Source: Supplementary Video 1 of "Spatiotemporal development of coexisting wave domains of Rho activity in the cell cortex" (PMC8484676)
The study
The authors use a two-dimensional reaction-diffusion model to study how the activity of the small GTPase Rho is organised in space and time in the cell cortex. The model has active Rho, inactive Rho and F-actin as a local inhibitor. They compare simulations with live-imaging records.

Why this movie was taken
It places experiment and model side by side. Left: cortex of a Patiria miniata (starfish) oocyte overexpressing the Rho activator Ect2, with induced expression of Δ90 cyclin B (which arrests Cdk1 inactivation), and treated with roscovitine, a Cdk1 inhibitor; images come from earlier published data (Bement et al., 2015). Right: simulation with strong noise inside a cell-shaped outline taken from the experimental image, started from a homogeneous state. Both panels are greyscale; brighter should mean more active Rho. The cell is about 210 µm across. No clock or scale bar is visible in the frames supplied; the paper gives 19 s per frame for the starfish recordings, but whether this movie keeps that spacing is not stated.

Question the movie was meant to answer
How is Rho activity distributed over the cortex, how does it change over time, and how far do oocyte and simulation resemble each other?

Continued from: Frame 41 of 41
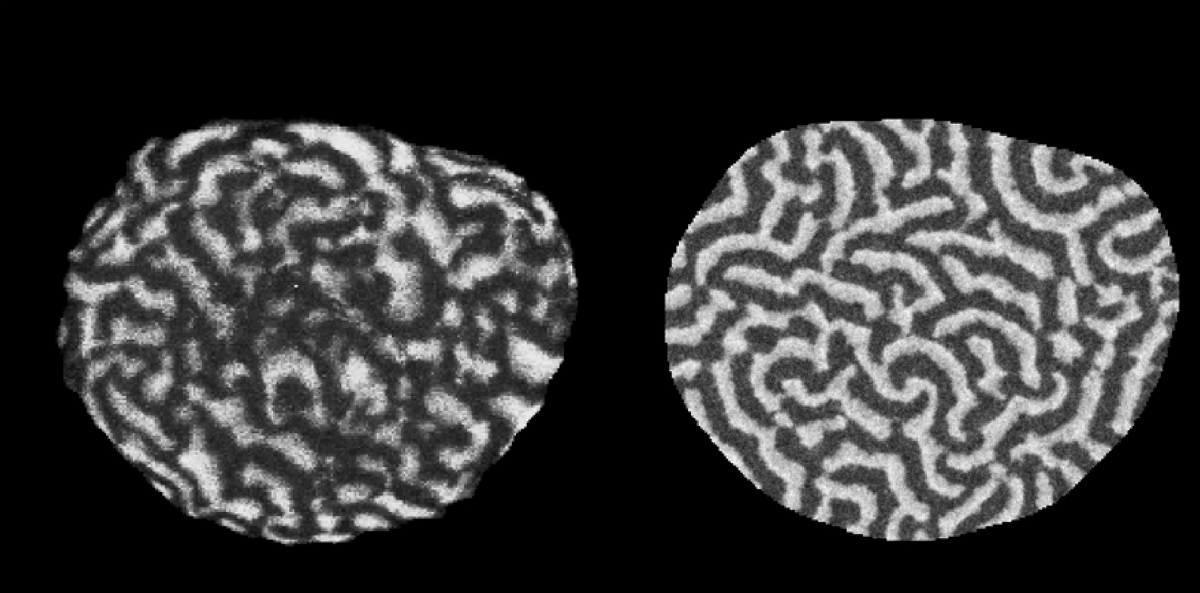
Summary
Ect2 activates Rho, active Rho probably promotes its own activation, and the F-actin it assembles follows with a delay and inhibits it. That loop makes the cortex excitable: activation invades recovered membrane and is silenced behind. F-actin is not shown, so its role here is inferred from other work (PMC4905281, PMC9206115).

The whole oocyte cortex cycles from frame 1, with long bands on the flanks and dimmer patches centrally. Each spot is active for about three frames and returns about every seven, and fronts travel at about 2.3 µm per frame. If the unconfirmed 19 s spacing holds, that is a period near 130 s and a speed near 0.12 µm/s (40 intervals, about 12.7 min). Stacked bands on the upper right flank move rimward throughout. A source near the top lights up around frames 4, 10, 17, 24–25, 31–33 and 38–39 and rebuilds rings about 45 µm across. The right flank sheds nested, spiral-like fronts in spells (9–27), fragments at 29, recovers at 33, then loses order again. The simulated pattern repeats itself closely every six frames, with travelling fronts of similar speed, and becomes smoother and more curled with time.

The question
The movie largely answers it. In the oocyte, active Rho forms bands, patches, arcs and partial rings over the visible cortex, strongest toward the flanks and rim. These are travelling fronts about 15–17 µm apart, launched repeatedly from sources. Beside the right-flank core, activity circulates steadily, about four turns between frames 13 and 41, so rotation contributes there even though the visible curl keeps breaking.

The simulation shares the spacing (about 15 µm), the speed, the regular cycle (about six frames against nearly seven), focal sources and outward wave trains, such as that leaving its upper right from frames 12 to 41. It differs in its even strength over the outline, where the oocyte's centre cycles only weakly, and in its regularity: the oocyte's pattern one cycle later matches less well. Pauses between the two-frame steps can make a moving front look like bands breaking and rejoining. One cell gives no variability, and the simulation's frame spacing is not stated.

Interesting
First, the top source fires about every seven frames in much the same place. Activity also circulates steadily around a point about 13 µm from its centre, so a lingering rotating wave end may drive it; locally raised Ect2 or faster recovery are alternatives. Recurrence is nearly certain, cause unknown. In starfish and frog oocytes with extra Ect2, paired defects of opposite rotation are described as spiral turbulence (PMC9206115). Faster imaging with Ect2 and F-actin probes, or local optogenetic Rho activation, could test this.

Second, a thick front near the right flank keeps its first site active for about five frames (32–36), against three elsewhere, while its outer edge moves on at 2–3 µm per frame. Inhibition may arrive late at its rear. The travel is certain, the cause a guess. Two-colour imaging should show delayed F-actin there. Local loss of F-actin raises wave amplitude and wavelength in earlier work (PMC4905281), so perturbing assembly should lengthen such pulses.

Third, the simulation grows more ordered, with about a third fewer points around which phases wind (frame 5 to frame 37), while the oocyte shows no such trend and its bands broaden only slightly. The model is probably still settling from its homogeneous start; in the same study's strong-noise series, short fragments also give way to long curls. The oocyte may be held in steady turbulence by uneven cortex or changing activator and inhibitor levels. Longer recordings of several cells, scored by the number of wave ends over time, plus simulations with uneven parameters, could test this.

